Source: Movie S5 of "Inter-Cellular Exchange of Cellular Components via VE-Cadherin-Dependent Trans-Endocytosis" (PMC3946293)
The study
The authors film fluorescently tagged VE-cadherin (VEC), the main adhesion protein of endothelial cell-cell junctions, in live cells. They mix cell populations carrying different colours and follow the tagged protein in flat culture, in 3D culture and in zebrafish vessels.

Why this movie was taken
It is the three-dimensional culture case. Human umbilical vein endothelial cells (HUVECs) expressing VEC-EGFP (green) or VEC-TagRFPT (red), made separately by lentivirus, were mixed on dextran-coated beads and embedded in a fibrin gel with fibroblasts (not labelled) added on top; sprouts were imaged after 3-7 days. Each fluorescent protein is fused to the cytosolic C-terminus of VEC. Panels, left to right: green channel, red channel, merge. Spinning disk confocal, 60x objective, one frame per minute for 32 min; the clock reads h:min:s. No scale bar is shown in the frames, and whether each frame is a single plane or a projection is not stated for the movie.

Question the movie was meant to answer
Where is each colour of tagged VEC in two neighbouring cells of a sprout, and does its distribution change over about half an hour?

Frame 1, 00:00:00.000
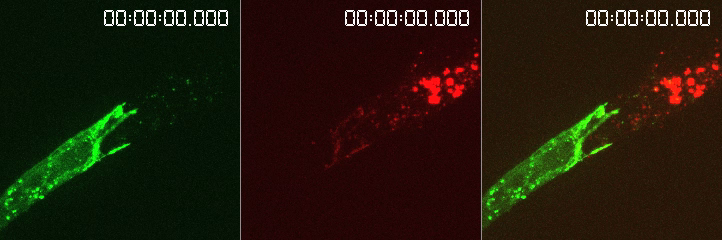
Two neighbouring endothelial cells share a junction in a sprout, each making its own tagged version of VE-cadherin. VE-cadherin spans the membrane: its outer domains bind VE-cadherin on the opposite cell, while its tail, which carries the tag here, links through catenins to actin. Endothelial cells also continually internalise and recycle or degrade it, so contacts can hold while the sprout remodels. Because each tag sits inside the cell that made it, tag found deep in the partner would imply that whole protein had crossed, probably with donor membrane.

The contact is already established. VEC-EGFP is concentrated in a thick band across the end of its cell and along prongs extending toward the partner, and weaker VEC-TagRFPT traces much of the same outline, brightest along the lower prong, as expected if both cells contribute to the junction. The EGFP cell also has diffuse surface signal and many puncta, probably vesicles. The TagRFPT cell holds most of its signal in large clusters away from the contact, perhaps late endosomes or lysosomes, where an acid-tolerant tag could stay visible. Notably, about 25 small EGFP puncta lie beyond the junction, over the TagRFPT cell's territory, and one small TagRFPT punctum lies behind the band, over the EGFP cell. Each could be VE-cadherin taken up from the neighbour, but fine overlying processes or, for the EGFP puncta, autofluorescence remain possible, and one frame shows no transfer.

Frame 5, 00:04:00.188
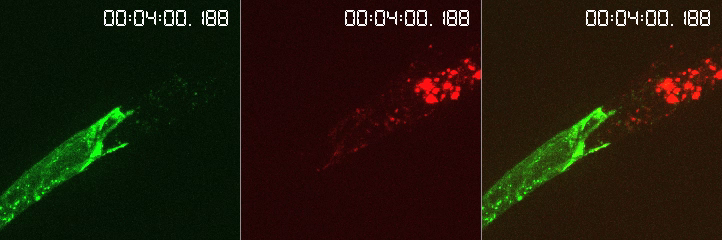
The contact holds while both cells keep remodelling it and moving their internal VE-cadherin. The EGFP cell's prongs and thick junctional band persist, but the two upper prongs change: the longer one draws back slightly and the gap between them narrows as VEC-EGFP bridges it, fastest in the last two minutes. Actin-driven movement of the cell edges, carrying cadherin along, could do this, though a small focus shift could contribute. The lower prong keeps its VEC-EGFP, but the TagRFPT streak along it falls by roughly a third. The TagRFPT along the rest of the band fades by a similar proportion, so bleaching could contribute as well as loss of the partner's cadherin.

In the TagRFPT cell, the big clumped compartments separate and regroup within minutes, as motile endosomes or lysosomes would. Many small EGFP puncta over this cell change position from minute to minute, but one of the brightest, just ahead of the prongs, holds its place within a small fraction of a cell width and edges back in step with the partner's compartments. That fits material carried in or on the partner, some of it motile and some nearly fixed. None is seen leaving the junction.

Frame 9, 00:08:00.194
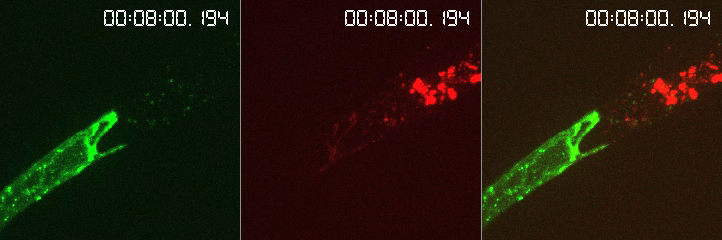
The EGFP cell draws in part of its leading edge and gathers its adhesions into a cleaner outline, while the partner's cadherin thins out on the lower prong. The side spike from the upper prong shortens and is gone by about 6 min, while VEC-EGFP at that tip thickens and the two upper arms become a narrow closed loop around a VEC-poor gap. This fits actin-driven retraction pulling cadherin into a continuous junction, though a focus shift could sharpen the loop.

The lower prong holds its length, but VEC-TagRFPT along it falls from 4 to 8 min to a little over half, leaving well under half of its starting level, while TagRFPT along the main band stays about level. VEC-EGFP on the prong dims too by 8 min, so focus could contribute, but bleaching alone would not single out the prong. The partner may be withdrawing cadherin, or its own edge, from this process; the faint TagRFPT loop around the upper arms remains.

Small EGFP puncta persist over the TagRFPT cell, mostly apart from its large compartments, which keep regrouping. A few sit just beyond the prongs, and one near the lower tip stays put from 6 to 7 min. These are candidate uptake carriers, but none is seen pinching off, and retraction of the spike does not demonstrate transfer.

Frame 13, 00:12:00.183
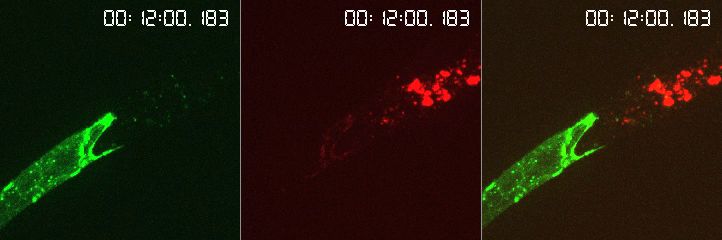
The two cells reorganise their shared junction from one thick node into two separate lines. At the base of the EGFP cell's prongs, a slit opens through the dense VEC-EGFP by about 10 min and widens to 12 min, when the lines lie about a third of a cell width apart. The rear band shifts back while the front strand stays near its old position and smooths into a curved arc joining both prongs. Vesicles in both cells also shift slightly backward, so the rear band may simply move with its cell while the front strand resists. TagRFPT, though faint, forms a similar loop and reaches further back along the EGFP cell's lower margin, so both cells contribute to both lines. Probably the partner's edge overlaps the EGFP cell, with the lines bounding the overlap; a ring junction around the sprout, seen obliquely and tilting or shifting focus, could look similar.

On the lower prong the two tags now part company. VEC-EGFP brightens again after its dip, but TagRFPT stays low and by 12 min is clear only near the base. The prong's outer part has therefore probably lost much of its adhesion to the partner while still extended.

EGFP puncta persist over the TagRFPT cell without clear accumulation, and none visibly leaves the splitting junction. A TagRFPT punctum appears well behind the contact, over the EGFP cell, at 12 min; it could be transferred protein or part of a thin overlying process.

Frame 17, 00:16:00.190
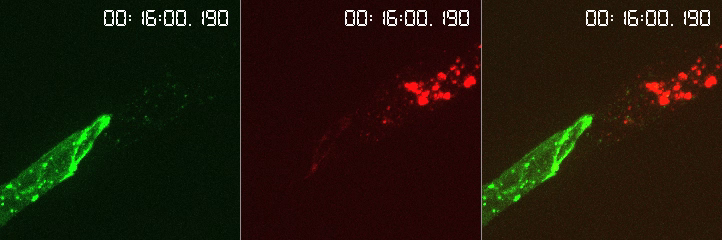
The EGFP cell abruptly pulls in its lower prong, then draws that side of the junction back. The prong, long extended but already poor in the partner's TagRFPT along its outer part, shortens by about a cell width to a thick stub between 12 and 13 min. The stub becomes a dense VEC-EGFP node that slides rearward more slowly along the cell margin through 16 min, while the upper tip moves back only slightly. The front arc straightens between tip and node, leaving a narrow, slanted closed loop. Fast recoil followed by slower retraction fits release of a tethered process under actomyosin tension, and the earlier loss of partner cadherin suggests, without proving, that weakened adhesion let it go.

The partner's faint TagRFPT trace loses the remaining branch at the prong's base and narrows with the loop, suggesting the two cells' cadherins remain coupled there. The closed two-line contact persists, but this collapse gives no support to a steadily advancing overlap.

Several faint EGFP puncta and a broken, very faint EGFP line lie along the prong's former path from 13 to 16 min. Retraction could leave a thin fibre or donor membrane on the partner, but similar puncta were present earlier and no detachment was captured at one frame per minute. The TagRFPT punctum over the EGFP cell stays visible to about 14 min.

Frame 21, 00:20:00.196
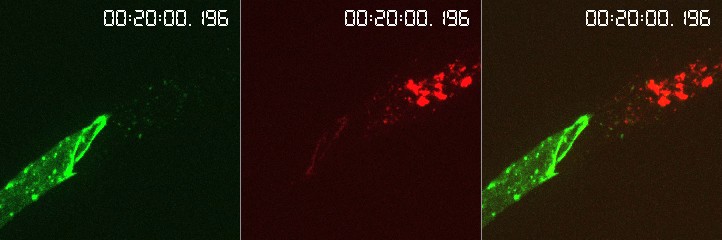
The EGFP cell's retraction largely stalls, and the contact settles into a narrow two-line loop with no sign of coming apart. The VEC-EGFP node left by the collapsed prong, which had been sliding rearward, now barely moves, and from about 17 min it puts out a short, pointed spike toward the partner that persists to 20 min. The spike could be a small actin-driven protrusion, or membrane pulled out at a site still attached to the partner. Just above the node the two lines merge into one thicker band by 20 min, as if the lower corner of the loop were zipping shut, though tilt could contribute. VEC-TagRFPT still follows the loop faintly, so both cells continue to supply the contact.

Ahead of the contact, a fine VEC-EGFP thread is clearest at 17 min along the collapsed prong's former path. It breaks into short pieces at 18 min, and a bright punctum sits at its far end by 19 min. This looks like a retraction fibre or donor membrane left on the partner and rounding up, which makes prong retraction a plausible source of EGFP puncta there. Because the thread was faint just after the collapse, it could also be EGFP-bearing membrane along the partner's edge, and uptake is not shown.

Vesicles in the EGFP cell rearrange every minute, while one large punctum at its lower margin stays put. EGFP puncta over the TagRFPT cell are a few brighter by 20 min but not clearly more numerous.

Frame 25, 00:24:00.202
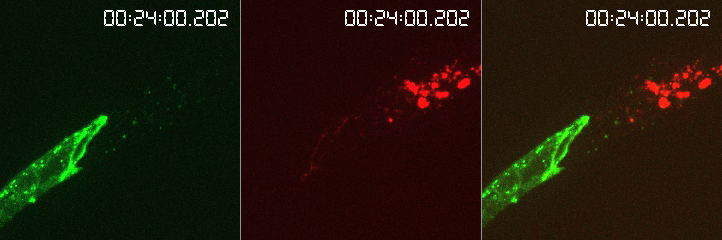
The two cells keep their contact while its lower corner loosens again. The lines that had seemed to be zipping together separate: by 24 min the front VEC-EGFP strand bows toward the partner and meets the rear line nearer the node, so the earlier merging was probably transient or a tilt effect. The upper tip stays anchored. The node's spike lengthens to about 22 min, then becomes a shorter, broader, fainter fringe. A small actin-driven protrusion spreading there fits better than a passive membrane tether, though actin is not labelled. VEC-TagRFPT still faintly follows the contact, which suggests that the partner's cadherin is remodelled alongside.

In the EGFP cell, puncta keep rearranging, and the diffuse signal thins over its front but not farther back, so a local change in focus or thickness is more likely than bleaching. In the TagRFPT cell, a compartment on the junction-facing side becomes prominent at 23–24 min, by movement, fusion or entry into focus.

EGFP puncta over the TagRFPT cell persist in similar numbers. They are weak at 21 min but recover, and two just ahead of the contact are among the brightest of the movie by 23–24 min, so there is no general fading and no evidence of net accumulation. A small TagRFPT punctum is also visible over the EGFP cell, more than a cell width behind the node, and shifts farther back by 24 min. It could be partner VE-cadherin inside this cell or the end of a thin partner process lying on it.

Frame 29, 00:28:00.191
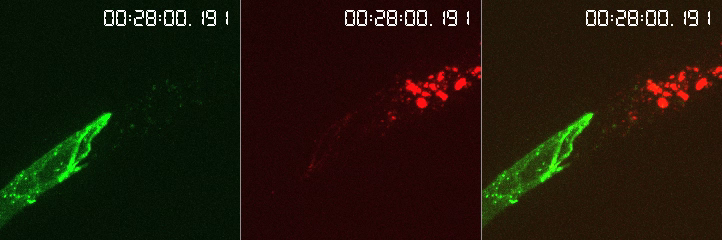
The EGFP cell probes toward its partner again while the two-line contact opens further. From the node, the fringe draws out into a slender spike by 26 min, then remains, somewhat thicker, at 28 min. Repeated extension at one site suggests local actin-driven protrusion, though a persistent attachment to the partner could also pull membrane out. The front VEC-EGFP strand bows forward and the loop widens, while the node stays put and the upper tip edges slightly toward the partner. VEC-TagRFPT still traces a faint loop, which supports both cells contributing to both lines.

A small EGFP punctum sits just beyond the spike at 26–27 min and is not distinct at 28 min. It could be a detached fragment, a bead-like piece of the spike itself, or a passing vesicle; separation was not captured.

Over the partner, EGFP puncta persist without clear accumulation. Two ahead of the upper tip stay in nearly the same place throughout, unlike the vesicles of the EGFP cell, which rearrange every minute with no steady loss from its front.

Over the EGFP cell, one TagRFPT punctum is now distinct in every frame and holds its place about one and a half cell widths behind the node. It is mostly separate from the EGFP vesicles around it. It may be VE-cadherin acquired in the opposite direction, though a piece of partner membrane lying on the cell surface could look the same.

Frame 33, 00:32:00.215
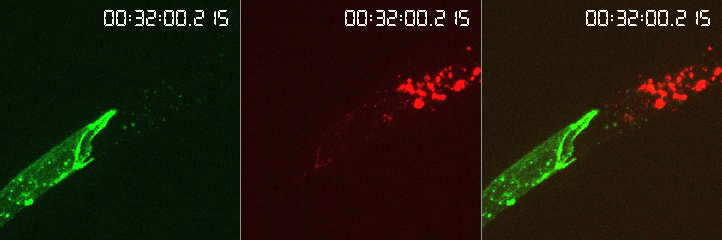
The EGFP cell shifts its contact slightly toward the partner and trims the adhesion trailing behind it. The node and upper tip both move forward while a large punctum farther back barely moves, so this is local remodelling rather than drift of the whole cell. VEC-EGFP behind the node thins and by 32 min breaks into a row of spots along the lower margin, perhaps junctional clusters dispersing or being internalised. The spike persists and brightens, and VEC-TagRFPT now lies along it as well, so it is probably stabilised by adhesion to the partner. The two lines draw together near the tip, but the loop stays open below, and faint VEC-TagRFPT still follows it.

The diffuse signal over the EGFP cell's front recovers somewhat, so its earlier thinning was not a lasting loss.

EGFP puncta remain over the partner in about the same number as at the start. The two bright ones just beyond the tip are probably those seen there for several minutes, which the advancing tip now approaches, rather than new arrivals. The TagRFPT punctum deep over the EGFP cell stays in place to about 30 min, dims, and is not distinct at 32 min, by moving, bleaching or leaving focus. Over 32 min this distribution is consistent with uptake of the neighbour's VE-cadherin, perhaps in both directions, but no transfer event was captured.

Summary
Two neighbouring endothelial cells keep a VE-cadherin contact while constantly reshaping it. VE-cadherin binds its counterpart on the opposite cell and links to actin inside, so adhesion and edge movement are coupled. At 0 min the EGFP cell holds the contact with a thick band and forward prongs, and faint VEC-TagRFPT follows much of the same outline. The upper prongs become a loop by 8 min, and by 12 min the dense node at the prong base has opened into two lines. Over the same time the lower prong loses more than half of the partner's TagRFPT while staying extended. Between 12 and 13 min it collapses into a node that slides rearward until about 16 min, probably under actomyosin tension. A fine EGFP thread, clearest at 17 min, lies along its former path, then breaks up. The node stalls, extends spikes from about 17 min and shifts forward by 32 min, while the loop narrows and reopens. Small EGFP puncta persist over the TagRFPT cell, and at times a TagRFPT punctum lies over the EGFP cell, consistent with uptake from the neighbour.

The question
The movie answers this partly. VEC-EGFP lies at the contact, over its own cell's surface, in that cell's vesicles, and in small puncta over the TagRFPT cell (0, 8, 16, 24 and 32 min). VEC-TagRFPT lies faintly along the contact, in small puncta and mainly in large compartments of its own cell. At least one TagRFPT punctum also lies deep over the EGFP cell (12–14 min, and in every frame from 24 to 30 min). The contact changes shape markedly (compare 0, 16 and 32 min), but the overall division persists: roughly 16 to 26 EGFP puncta are visible over the partner in each frame, with no net accumulation. The puncta suggest that the partner had acquired VE-cadherin, perhaps before filming. No detachment or uptake was captured, and a position inside either cell is not proven. In other work on HUVECs, about 9% of internalised VE-cadherin vesicles came from the neighbour and 81% from the cell's own surface (PMC4947187).

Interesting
First, EGFP puncta are not excluded from the partner's large TagRFPT compartments. Most lie elsewhere because the compartments cover little of the cell, but the overlap is about twice that expected by chance. Acquired VE-cadherin may travel to the same endosomes or lysosomes, although leak between channels, autofluorescence and overlap in depth could contribute. Confidence is moderate for the overlap, low for its cause. Endosome and lysosome markers, tag swapping, pH neutralisation and unlabelled-partner controls would test this.

Second, transfer may run both ways but looks unequal: many EGFP puncta against one or a few TagRFPT puncta. The EGFP cell also has much stronger surface signal, so direction could follow supply, differences in endocytosis or contact geometry. Confidence is high that the TagRFPT punctum exists, low that it is inside the EGFP cell. Matched expression, swapped tags and many cell pairs, with endocytosis blocked in one partner, would help.

Third, the partner's cadherin leaves the lower prong before the prong collapses, and the later spike persists as TagRFPT comes to lie along it. Adhesion to the partner may decide which processes survive tension. Confidence is high for the order of events, moderate for coupling and low for cause. An actin reporter, fast volumetric imaging, laser cutting and myosin inhibition could test this, show whether the loop bounds an overlap or a tilted ring, and reveal whether collapsing prongs leave donor membrane on the partner.

